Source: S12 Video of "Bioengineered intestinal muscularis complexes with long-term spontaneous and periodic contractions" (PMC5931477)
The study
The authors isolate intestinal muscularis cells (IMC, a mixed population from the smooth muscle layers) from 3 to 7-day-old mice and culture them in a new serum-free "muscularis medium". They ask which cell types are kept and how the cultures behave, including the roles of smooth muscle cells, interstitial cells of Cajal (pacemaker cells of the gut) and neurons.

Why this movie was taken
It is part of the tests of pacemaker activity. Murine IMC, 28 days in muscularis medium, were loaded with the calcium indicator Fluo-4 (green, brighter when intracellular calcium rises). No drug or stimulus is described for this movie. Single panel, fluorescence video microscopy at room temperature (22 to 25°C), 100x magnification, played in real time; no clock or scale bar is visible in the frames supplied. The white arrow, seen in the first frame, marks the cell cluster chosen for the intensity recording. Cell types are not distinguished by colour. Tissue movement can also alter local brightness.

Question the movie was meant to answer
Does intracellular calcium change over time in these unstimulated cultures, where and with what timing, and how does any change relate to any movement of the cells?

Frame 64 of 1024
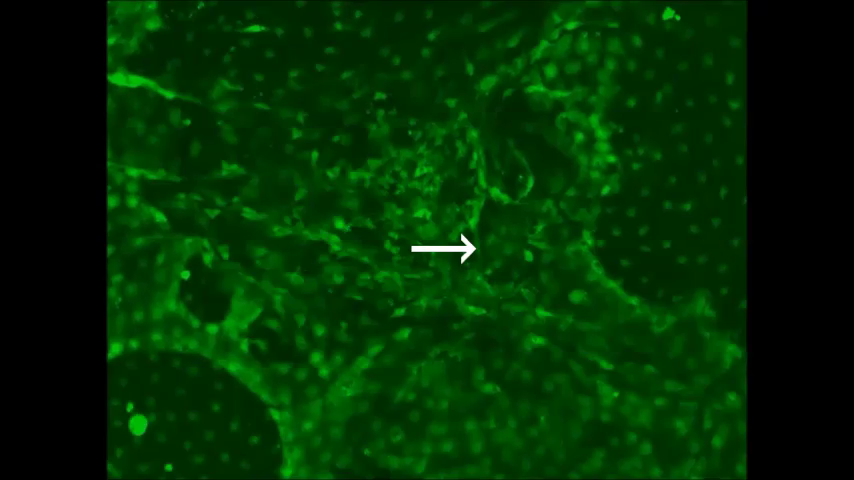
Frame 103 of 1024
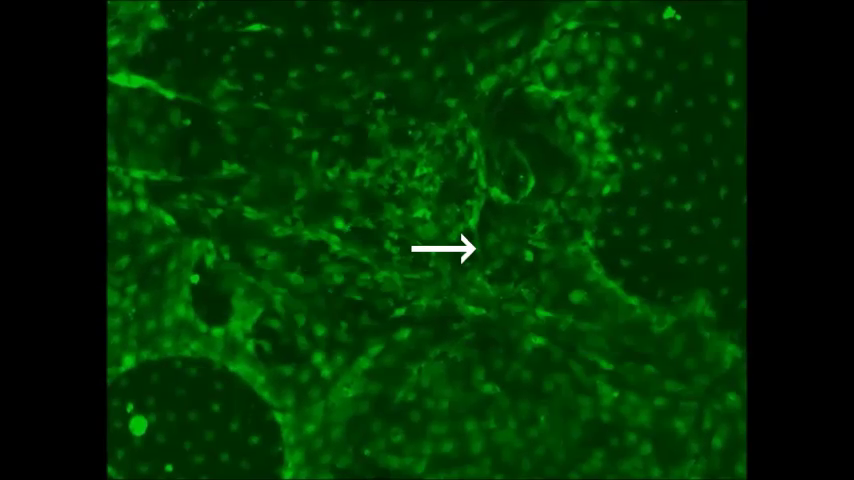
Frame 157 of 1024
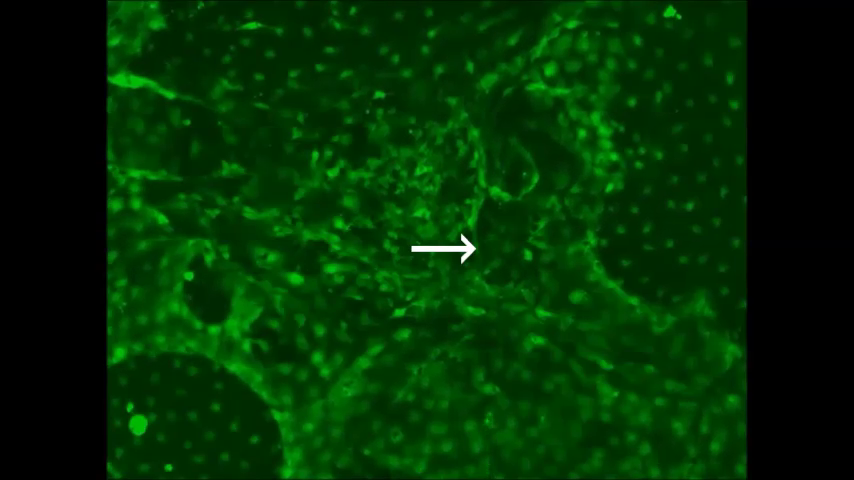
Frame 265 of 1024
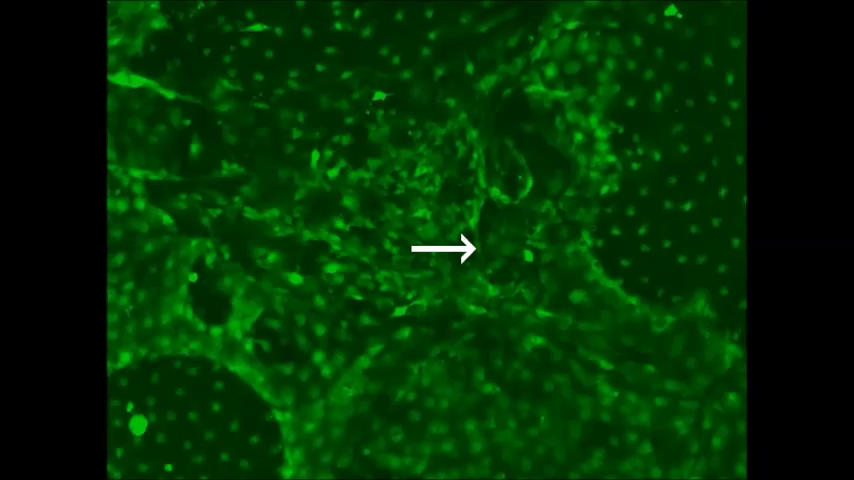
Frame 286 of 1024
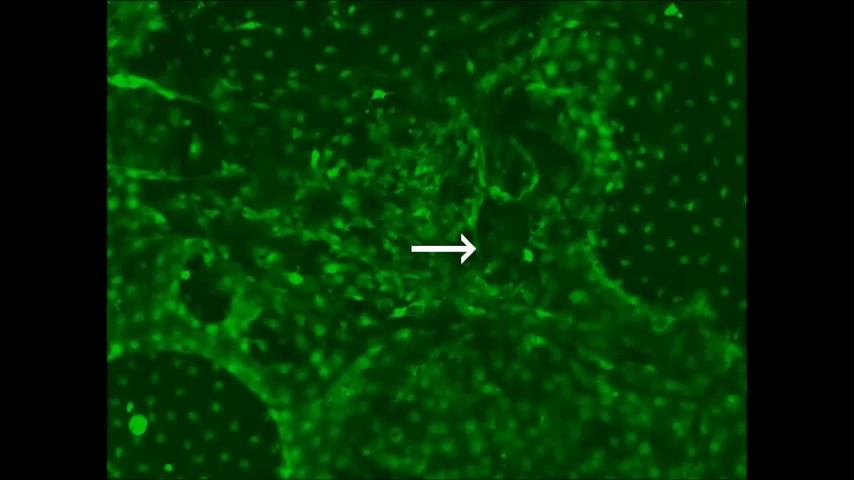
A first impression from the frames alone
The strand varies how long it holds, but its rest before the next pull is short and nearly constant. Seen, using the timings in the notes: complete recoil to next onset is roughly 60 to 71, 157 to 178, 231 to 247, 286 to about 300, 361 to 375, 427 to 440, 541 to about 555 and 611 to by 623, so about 10 to 20 frames, while the pulls themselves last from about 30 to nearly 90 frames. The sheets agree: out at 234 and in at 264, out at 439 and in at 468, out at 541 and in at 585, out at 616 and in at 644. Inference: most of the irregularity in the strand's cycle may come from contraction duration, with the next pull timed from release. That suits a relaxation-type oscillator with a fixed recovery time, or re-excitation by stretch during recoil, better than an independent clock firing at fixed intervals. Later pulls are sampled too coarsely to prove it, and one late rest seems longer (about 784 or later to after 805).

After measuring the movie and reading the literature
Strand's short "rest" may be its contraction
A strip of cultured gut muscle does alternate between a short phase of near-constant length and a long, variable one, but the short phase is more likely the contraction than the rest, so no special recovery timer is needed.

The limit comes first: the muscle that moves this strand lies at or beyond the left frame edge, so the decisive test, its calcium, could not be run. What follows concerns one strand, one movie and 12 complete events.

The culture holds at least two separate moving units. One, at the arrow and the loop beside it, beats 25 times and is evidently what Fig 4D plots. The other, around the oval gap at left, moves 13 times and is not phase-locked to the first.

The timing claim is correct. The gap-wide phase lasts 16-20 frames in 12 of 12 complete events; the gap-narrow phase lasts 36-90. The contrast survives every threshold, although "short" depends on threshold because the return is slow. That cycle length follows the long phase is then nearly arithmetic. The suspected long late rest is an ordinary 20 frames.

The naming of the phases is probably wrong. In the arrow cluster, calcium rises before or at the brief movement in 20 of 24 beats, so there the brief phase is the contraction, as the paper's calcium-then-movement order implies. In S13, ten calcium events of 14.6±3.0 frames are separated by 70±16.5 frames, with brief movement beside them. Around the gap, a calcium rise precedes the supposed pull in only 1 of 72 patch-events. Brightness in the narrow state follows compaction, which the paper shows is enough to brighten a region. The simplest account is a stereotyped leftward contraction followed by a rest of variable length. "Release" would then be contraction onset, and no fixed recovery time or re-excitation by recoil is needed.

Several results do not help this reading. The same patches also lack a calcium rise before leftward movement (4 of 72), which fits an unseen source but does not show one. Tissue is stretched in the wide phase in 12 of 12 events, but that is equally compaction in the narrow phase. In the loop the resting position is the more repeatable one; in the gap the long state is not (SD 0.63 versus 0.54 px). Leftward motion is faster in 12 of 12, but the loop lacks that asymmetry. The loop also lacks the contrast in relative variability (CV 0.14 and 0.12), so the pattern is not general even within this movie. I therefore hold the reversed reading at about 68%.

The passages read, Figs 1 and 4, S1 Fig and S2 Code do not analyse this strand or phase durations. Related pacemaker work describes rhythmic brief calcium events. This is a sound measurement with a likely inverted reading, and of low interest.

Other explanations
1. First reader's reading, long narrow state is active and the next pull is timed from release (about 15%). For: tissue is compact and brighter when narrow; the long state is no more repeatable than the short one. Against: calcium rise before inward movement in only 1 of 72 patch-events, against 20 of 24 beats in the control. Compaction alone brightens (S1 Fig).
2. Two opposing active units, one off-frame and one near the gap (about 12%). For: notches and slow creep in the long phase. Against: no phase-locked calcium rise in visible patches.
3. Right-hand loop sets gap timing (under 5%). Against: R=0.23, p about 0.54 for 12 outward onsets; R=0.13, p about 0.84 for 11 inward onsets.
4. Codec, drift or tracking artefact (under 2%): step period 60 frames does not match; 12 of 12 complete events are visible by eye-scale motion.

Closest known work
Nearest opened: PMC5931477 (source): Fig 4D and 4E show brief calcium events separated by rests in this culture. What is left as new is only the phase-duration measurement in one unplotted strand.
PMC7806270 (passages opened): murine colon pacemaker cells fire calcium transients about 15 per min, mean 2.1±0.4 s, and pace muscle. Same rhythmic-event pattern; differs in intact tissue, slower events, no fixed-duration/variable-interval test in the passages read.
PMC12373395 (passages opened): chick gut contractile organoids, calcium and contraction concomitant, contraction intervals reported; differs in species, no duration-versus-interval test in the passages read.
PMC4740389 and PMC7093646: search openings only, background.

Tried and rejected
Optical-flow warping for tissue-frame calcium: fails near the left edge; replaced by tracked patches. Speed asymmetry as proof: dropped, the loop control lacks it. Local stretch as proof: dropped, symmetric between readings. End-position repeatability: works in the loop, neutral to contrary in the gap. Onset lag across patches: mostly -6 to -4 frames, no direction resolved. Amplitude versus preceding long phase: r=0.14. Phase locking to the loop: none. S2 and S3 traces: unusable. Searches: no paper with the fixed-rest claim.

